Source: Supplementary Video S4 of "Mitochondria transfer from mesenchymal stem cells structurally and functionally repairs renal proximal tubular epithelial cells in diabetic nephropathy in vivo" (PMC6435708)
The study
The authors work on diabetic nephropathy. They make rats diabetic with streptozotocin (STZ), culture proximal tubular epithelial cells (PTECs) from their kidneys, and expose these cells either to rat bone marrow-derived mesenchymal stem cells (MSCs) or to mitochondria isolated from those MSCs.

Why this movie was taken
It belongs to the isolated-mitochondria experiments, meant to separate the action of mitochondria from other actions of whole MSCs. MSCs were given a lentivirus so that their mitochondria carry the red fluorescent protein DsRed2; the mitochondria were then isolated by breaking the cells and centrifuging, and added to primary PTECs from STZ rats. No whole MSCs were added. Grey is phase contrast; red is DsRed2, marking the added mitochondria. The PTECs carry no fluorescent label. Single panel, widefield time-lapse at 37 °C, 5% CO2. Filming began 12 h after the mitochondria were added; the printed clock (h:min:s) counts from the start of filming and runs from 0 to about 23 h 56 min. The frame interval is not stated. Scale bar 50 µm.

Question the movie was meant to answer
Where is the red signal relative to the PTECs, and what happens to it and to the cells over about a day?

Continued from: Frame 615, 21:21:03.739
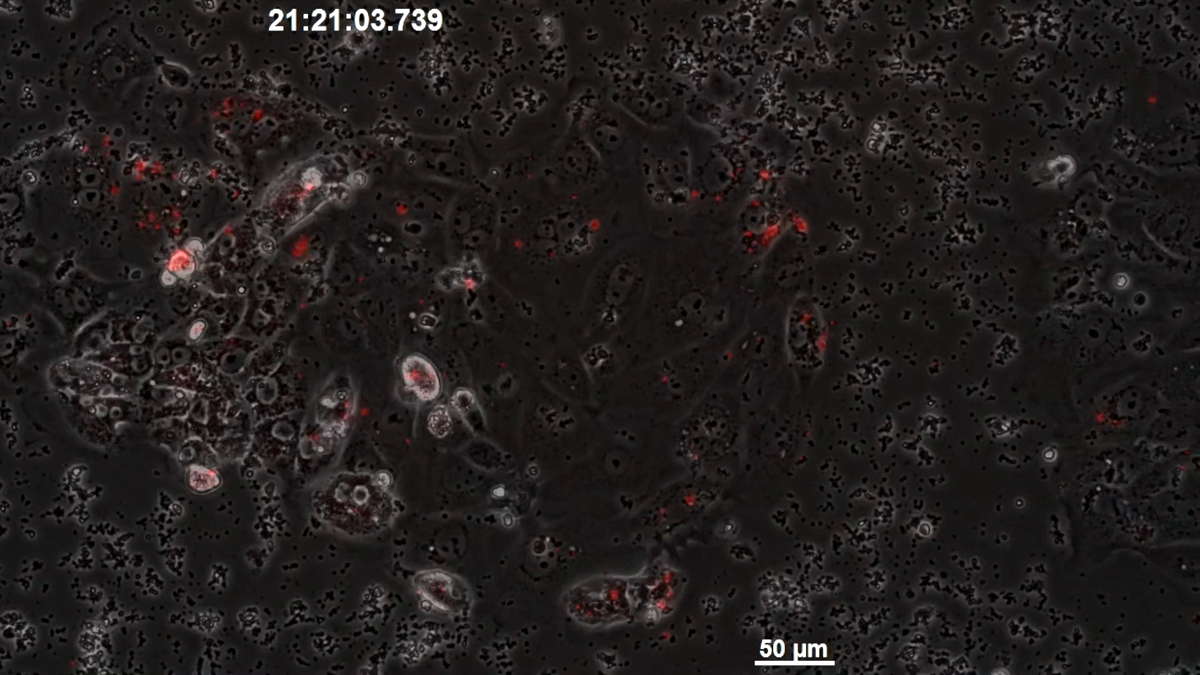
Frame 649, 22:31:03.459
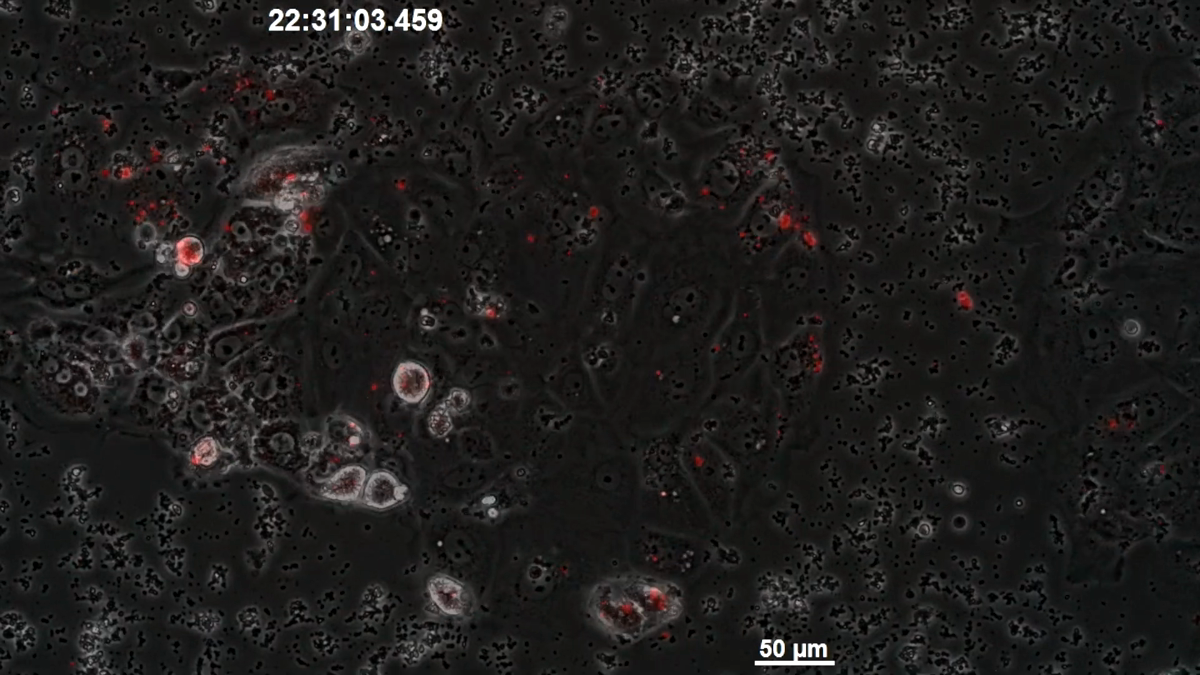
A PTEC near the piled group's lower margin appears to divide, which would mean some of these stressed cells can still cycle. The cell is broad and granular, with two apposed nucleus-like rings. It rounds between 21:56 and 22:02 into a bright-rimmed, lemon-shaped body, holds that shape for about 25 minutes, then notches near its middle at 22:26. By 22:31 two similar-sized bodies lie in contact with a clear boundary between them. A single rounded body cleaved within minutes fits cytokinesis better than two neighbours drifting apart, and the parent was probably binucleate. No chromosome plate is resolved and there is no DNA marker, so nuclear division is inferred.

The group's other cells flatten into a sheet with visible nuclei. The supposedly extruded DsRed2-bearing body draws about 15–20 µm back to their edge, so its extrusion was incomplete or it stayed tethered. The neck column shortens into a cap, and the DsRed2 clump follows it upward.

The motile cell compacts into an oval, retaining its discrete DsRed2 patches. A new clump on bare ground beyond the island at 22:31 suggests that labelled material still circulates. Uptake remains unresolved.

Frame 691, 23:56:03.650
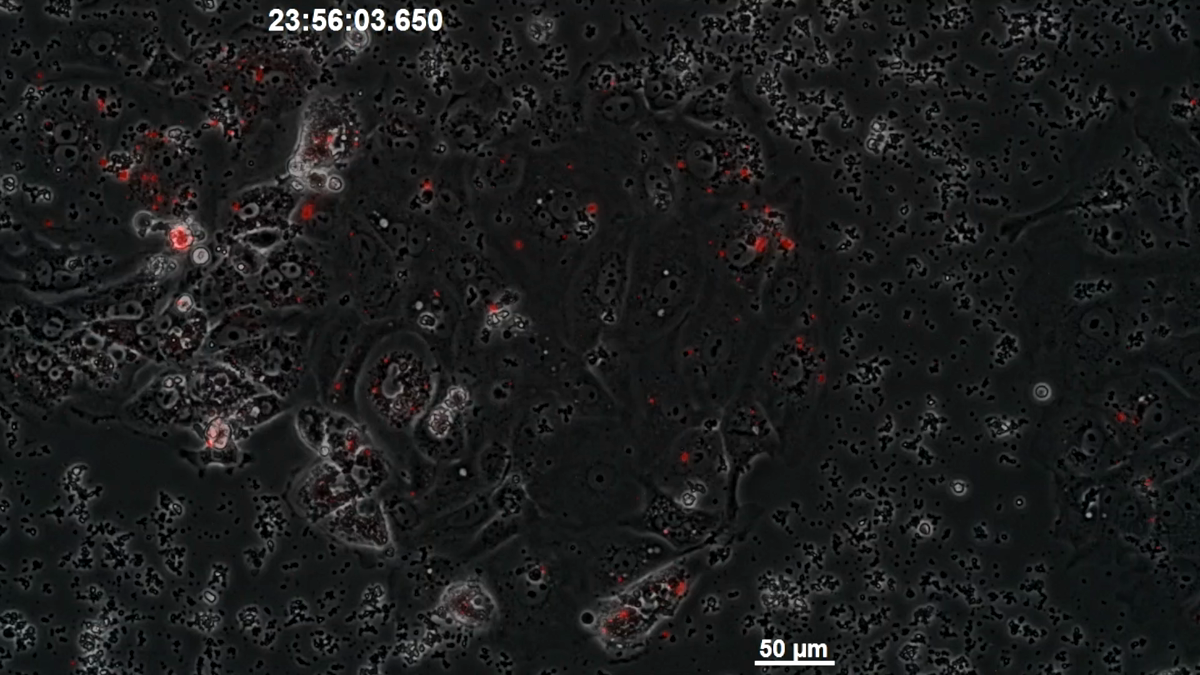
Rounded PTECs are re-attaching and spreading, which shows that rounding here often precedes recovery rather than death. The bright cell in the island's near edge, rounded for most of the day, flattens steadily from 22:46 and has a visible nucleus by 23:11, then a broad thin margin. Its DsRed2 puncta lie among granules around the nucleus, largely absent from that margin. This is some of the better evidence for endosomal or lysosomal cargo, although surface material is not excluded.

The two bodies formed by the apparent cleavage also flatten side by side, sharing a straight border, as daughters re-spreading after division would. Their link to the piled group's lower patch parts between 23:26 and 23:46.

The neck cap moves about 20 µm away while the DsRed2 clump shifts only about 6 µm, so the earlier idea that the clump follows it fails. The DsRed2-filled sphere shrinks among blebs, probably dying, and the motile cell elongates with its puncta. The clump on bare ground leaves by 22:46. After a day, DsRed2 remains discrete, without a visible network.

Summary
Proximal tubule cells attach through adhesions, spread by actin protrusion, and contract under actomyosin tension; isolated mitochondria can enter cells elsewhere mainly by macropinocytosis (PMC7404190). At clock 0, 12 h after addition, a flat island of PTECs lay beside a partly piled group, with sparse DsRed2 puncta. Through about 7 h, piled cells rounded, blebbed and condensed while drifting DsRed2 clumps stuck to both groups, some only briefly; a spread cell above the piled group gathered several. Between about 7:36 and 17 h, cells alternately spread and rounded, while clumps travelled with margins, split and regathered. One motile cell left the island from 8:31 carrying puncta. From 17 to 24 h spreading prevailed despite local retractions, and by 23:56 the former piled group was largely a flat sheet with visible nuclei. Early rounding was therefore often reversible, although the DsRed2-filled sphere was probably dying. The recovery cannot be credited to mitochondria: this movie has no untreated control and no functional readout.

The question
The movie answers partly. DsRed2 is mostly on or in the PTECs, with some on bare ground or loose bodies. The area of bright DsRed2 in and around the cells rises more than fourfold to a peak near 12 h, then falls by about 40% by 23:36, while a punctum on the ground keeps its brightness, so bleaching is unlikely. Clumps breaking into smaller, dimmer spots account for part of the fall; on the cell above the piled group, one clump at 2 h becomes about a dozen spots by 20 h. Loss or breakdown could add to it. By 23:56, puncta lie among perinuclear granules, suggesting endosomal or lysosomal cargo, and no DsRed2 network is visible. The PTECs survive in large part and end more spread. Association and retention are clear; internalisation is likely for some puncta but unproven in widefield, and fusion with host mitochondria or functional benefit is not shown.

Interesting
PTEC margins may clear debris that flow brings to them. Bare ground surrounds the piled cells at clock 0; a clump that drifted in was drawn into the group between 6:16 and 6:56, and the motile cell took up or bound a ground-fixed punctum at 15:41. Tubular epithelial cells are phagocytic in kidney injury (PMC10188997), with KIM-1 one known receptor, so uptake might not be mitochondria-specific. A condensed labelled body also stuck to the neck column at 19:16, so some DsRed2 may arrive with cell remnants. Confidence is moderate; compare beads, heat-damaged mitochondria and KIM-1 blockade, with confocal imaging and a lysosomal dye.

One cell leaves the island, moves about 45 µm in 50 minutes (8:16–9:06), repeatedly rounds and keeps DsRed2 to 23:56. It could be a migratory, dedifferentiated PTEC or a contaminating phagocyte. Movement is certain, identity uncertain; stain for megalin, vimentin and CD68 after tracking.

A cell with two nucleus-like rings rounds by 22:02, notches at 22:26 and is two bodies by 22:31, which flatten by 23:56. This is probably division of a binucleate cell, implying that some stressed cells still cycle. Confidence is moderate; a live DNA dye would settle it, and EdU counts with and without mitochondria would test any effect on proliferation.

